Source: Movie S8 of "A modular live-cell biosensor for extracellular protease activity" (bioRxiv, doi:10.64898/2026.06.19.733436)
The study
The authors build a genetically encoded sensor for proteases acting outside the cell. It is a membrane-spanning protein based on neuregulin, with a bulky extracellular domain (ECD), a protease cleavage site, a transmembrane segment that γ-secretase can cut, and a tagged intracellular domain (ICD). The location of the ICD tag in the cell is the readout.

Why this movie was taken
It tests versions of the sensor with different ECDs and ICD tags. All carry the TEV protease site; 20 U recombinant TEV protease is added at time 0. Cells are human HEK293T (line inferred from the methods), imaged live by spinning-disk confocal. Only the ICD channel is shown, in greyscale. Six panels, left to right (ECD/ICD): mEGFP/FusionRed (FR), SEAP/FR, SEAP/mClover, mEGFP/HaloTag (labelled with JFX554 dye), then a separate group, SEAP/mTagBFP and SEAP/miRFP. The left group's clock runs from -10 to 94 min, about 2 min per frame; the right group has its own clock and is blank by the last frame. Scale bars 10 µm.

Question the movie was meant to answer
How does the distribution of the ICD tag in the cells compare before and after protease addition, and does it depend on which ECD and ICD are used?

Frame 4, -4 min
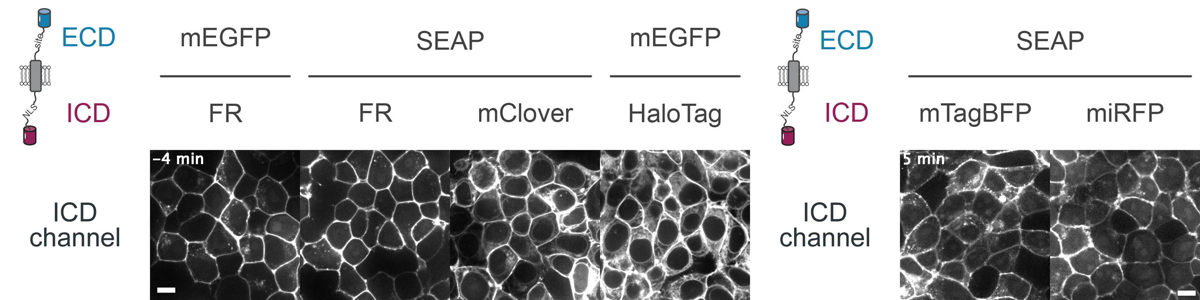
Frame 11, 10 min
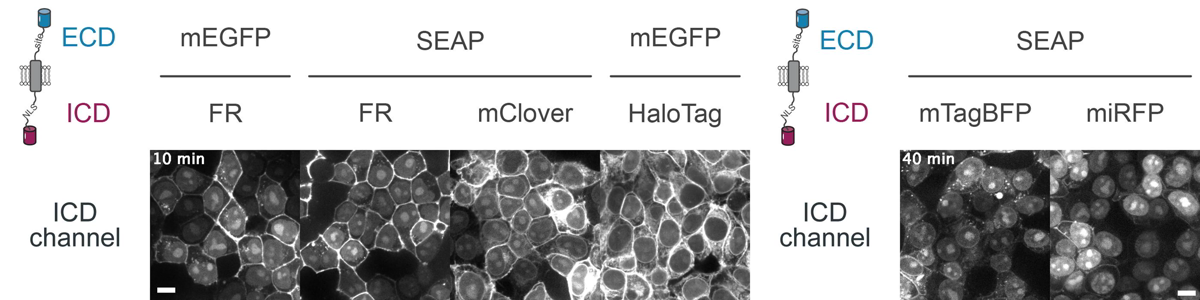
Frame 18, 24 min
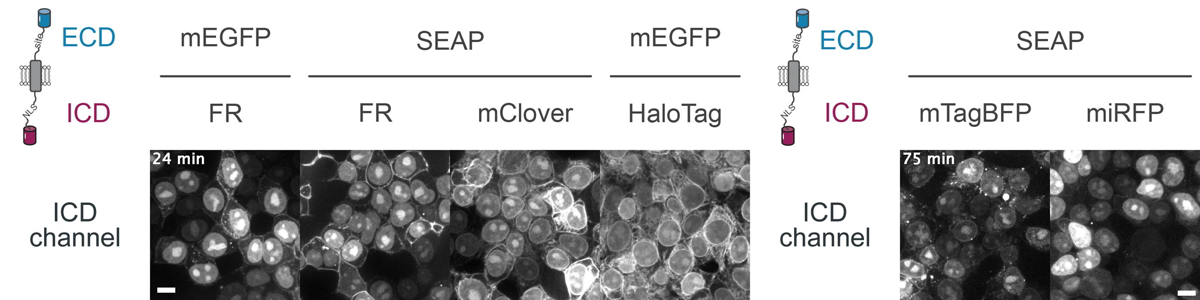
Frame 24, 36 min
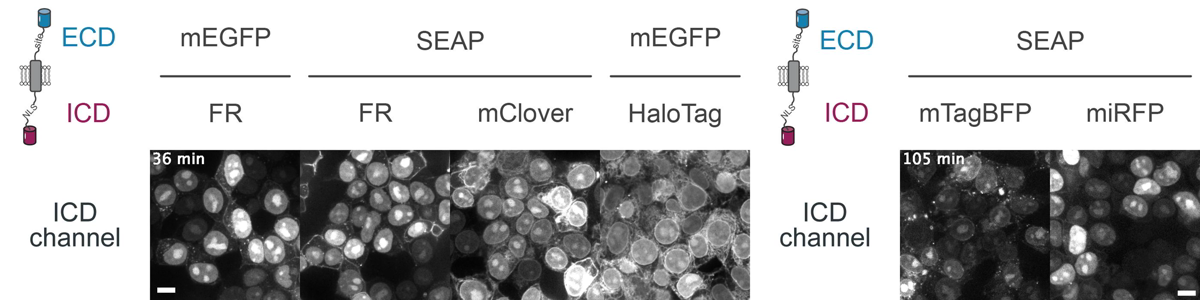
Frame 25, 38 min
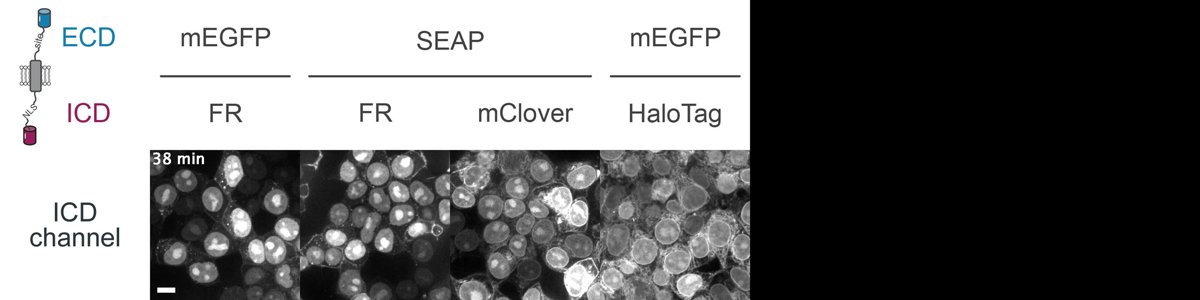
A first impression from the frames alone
Nucleolus-like bodies show ICD early, before the nucleoplasm is full, suggesting saturable binding sites. Seen: bright bodies already stand out in miRFP nuclei at 5-10 min and in FR nuclei at about 4-6 min, when the surrounding nucleus is still dim and membrane outlines are strong. Later the whole nucleus is bright. Inference: the first imported ICD may occupy nucleolar RNA or protein sites, with nucleoplasm filling after these approach saturation. This would make the nucleolus the most sensitive early readout and would bias whole-nucleus kinetics. A constant partition ratio with low background would look similar by eye, so the ratio must be measured.

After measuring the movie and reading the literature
Sensor fragment enriches in nucleolus-like bodies during import
The released sensor fragment makes nucleolus-like bodies about twice as bright as the rest of the nucleus from early on, and in most measured nuclei (26 of 39) that ratio changes little while the nucleus fills, so the movie does not support these bodies filling first and saturating, although weak saturation cannot be excluded.

The decisive tests, a nucleolar marker, an NLS mutant, FRAP and unclipped data, are not in these files, and the washout test failed. What follows concerns order of filling only.

When TEV protease strips the sensor's outer domain, gamma-secretase frees a tagged fragment that enters the nucleus. The first reader saw bright nucleolus-like bodies early and proposed that their sites fill first, then saturate.

The bodies are real. They appear by 4-8 min in FusionRed nuclei and by 10 min in miRFP nuclei, with membranes still bright. The same masks show no excess before protease in three panels; mClover does (1.29). They recur in S2, S5 and S7.

They do not visibly precede the nucleoplasm. The uncorrected ratio is lowest at the start and climbs, since out-of-focus membrane light dilutes contrast. With each nucleus's pre-protease level subtracted, the median is about 2 from the first measurable frames. Comparing early and late filling in each nucleus, 26 of 39 change by less than about a quarter; 10 start higher, as the claim needs, and 3 start lower. Simulated sites half-full at 10-20% of the peak would put 31-36 of 39 in the first group, so strong saturation would have been caught. Sites half-full at the peak would put only 5 there, so weak saturation would be missed. The evidence is best in mEGFP/FR (6/7 steady) and poor in mClover (3/8).

Several measurements lean the other way. If early haze were 30% above the pre-protease level, 19 of 38 nuclei would start high. That is plausible for the first minutes, as Fig. S6a shows a nuclear jump at addition. The ratio falls after its peak in 26 of 34 nuclei, more where the nucleus brightened more. Early slopes exceed late slopes in 7/7 mEGFP/FR and 8/10 mClover nuclei, though not in miRFP (3/9 show late<early). The intercept test is too noisy: 16 of 40 nuclei match haze, 13 lean toward early excess. In S2 the median stays flat, but single nuclei both fall and rise. Mask blur, clipping and haze error could give the late fall.

The best reading is roughly constant partition (about 70%), with weak saturation open (about 20%). The fragment carries PKKKRKV beside KTKKQRQK, and basic stretches are known to favour nucleoli. Charge as the cause is inferred. Biosensor 1.0 lacks bodies by eye, but it hardly accumulates in nuclei at all, so it is no test.

The paper shows the bodies in images and quantifies whole nuclei only. This is an ordinary property of a basic nuclear cargo.

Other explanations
1. Strong saturable sites filled first: about 5%. Predicts early/late above 1.25 in most nuclei; seen in 10/39.
2. Weak, graded saturation: about 20%. For: the ratio falls from 12-20 min to 30-40 min in 26/34 nuclei (mEGFP/FR 8/8, median 0.87; SEAP/FR 6/8, 0.93; mClover 8/10, 0.97; miRFP 4/8, 0.97; later window for miRFP), more in nuclei that brightened more (rho -0.55, -0.71, -0.77, -0.19; p 0.16, 0.05, 0.01, 0.65). Brighter nuclei also have lower ratios across cells (rho -0.36 to -0.72). Against: nucleoplasm is in the denominator, fixed masks blur as bodies deform, display intensity is clipped; any of these gives the same trend. Half-saturation at peak level is undetectable here.
3. Slow loading of bodies after nuclear entry: about 3%. For: mEGFP/FR ratio rises 1.95 to 2.33. Same size as haze error.
4. Haze or optical contrast alone: about 2%. The pre-TEVp ratio is about 1 in three panels and becomes 2.

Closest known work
Nearest opened: PMC3596294 (passages): a basic NOA36 segment sends eGFP to nucleoli in mammalian cells and needs three lysines. Same: a short basic segment on a fluorescent protein. Differs: dedicated nucleolar signal; the passages read give no import time course.
PMC9659390 (passages): basic residues suffice for nucleolar partition in trypanosomes, and it cites similar mammalian results. Differs: organism; no acute release.
PMC12375970 (passages): EGFP-SV40 NLS is strongly nuclear; nucleolar enrichment not reported in the passages read.
PMC4786410 (abstract only): NPM1 binds arginine motifs of nucleolar signals.
Left as new: only the ratio during acute release of this sensor's fragment, with the expected outcome.

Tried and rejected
Tests that came out weak or against: (a) X-intercept of body excess: panel medians sit near haze (+1.4, +1.8, +5.4, -3.1), but only 16/40 nuclei are within 10 grey levels, 13/40 lie below -10 (the claim's direction), 7/40 above +10, 4/40 had no positive slope; S2: 4/8 within 10, 3/8 below -10. Too noisy to carry the conclusion. (b) Early/late slope: late<early in mEGFP/FR 7/7, SEAP/FR 8/14, mClover 8/10, miRFP 3/9; formally favours saturation in two panels, but falling haze inflates early slopes. (c) Haze 1.3x: see observation. (d) S7 washout: segmentation and tracking failed. Not run: S5 dose series, Halo and TagBFP panels, S6. Cannot be run from these files: nucleolar marker, NLS mutant, FRAP, unclipped data.

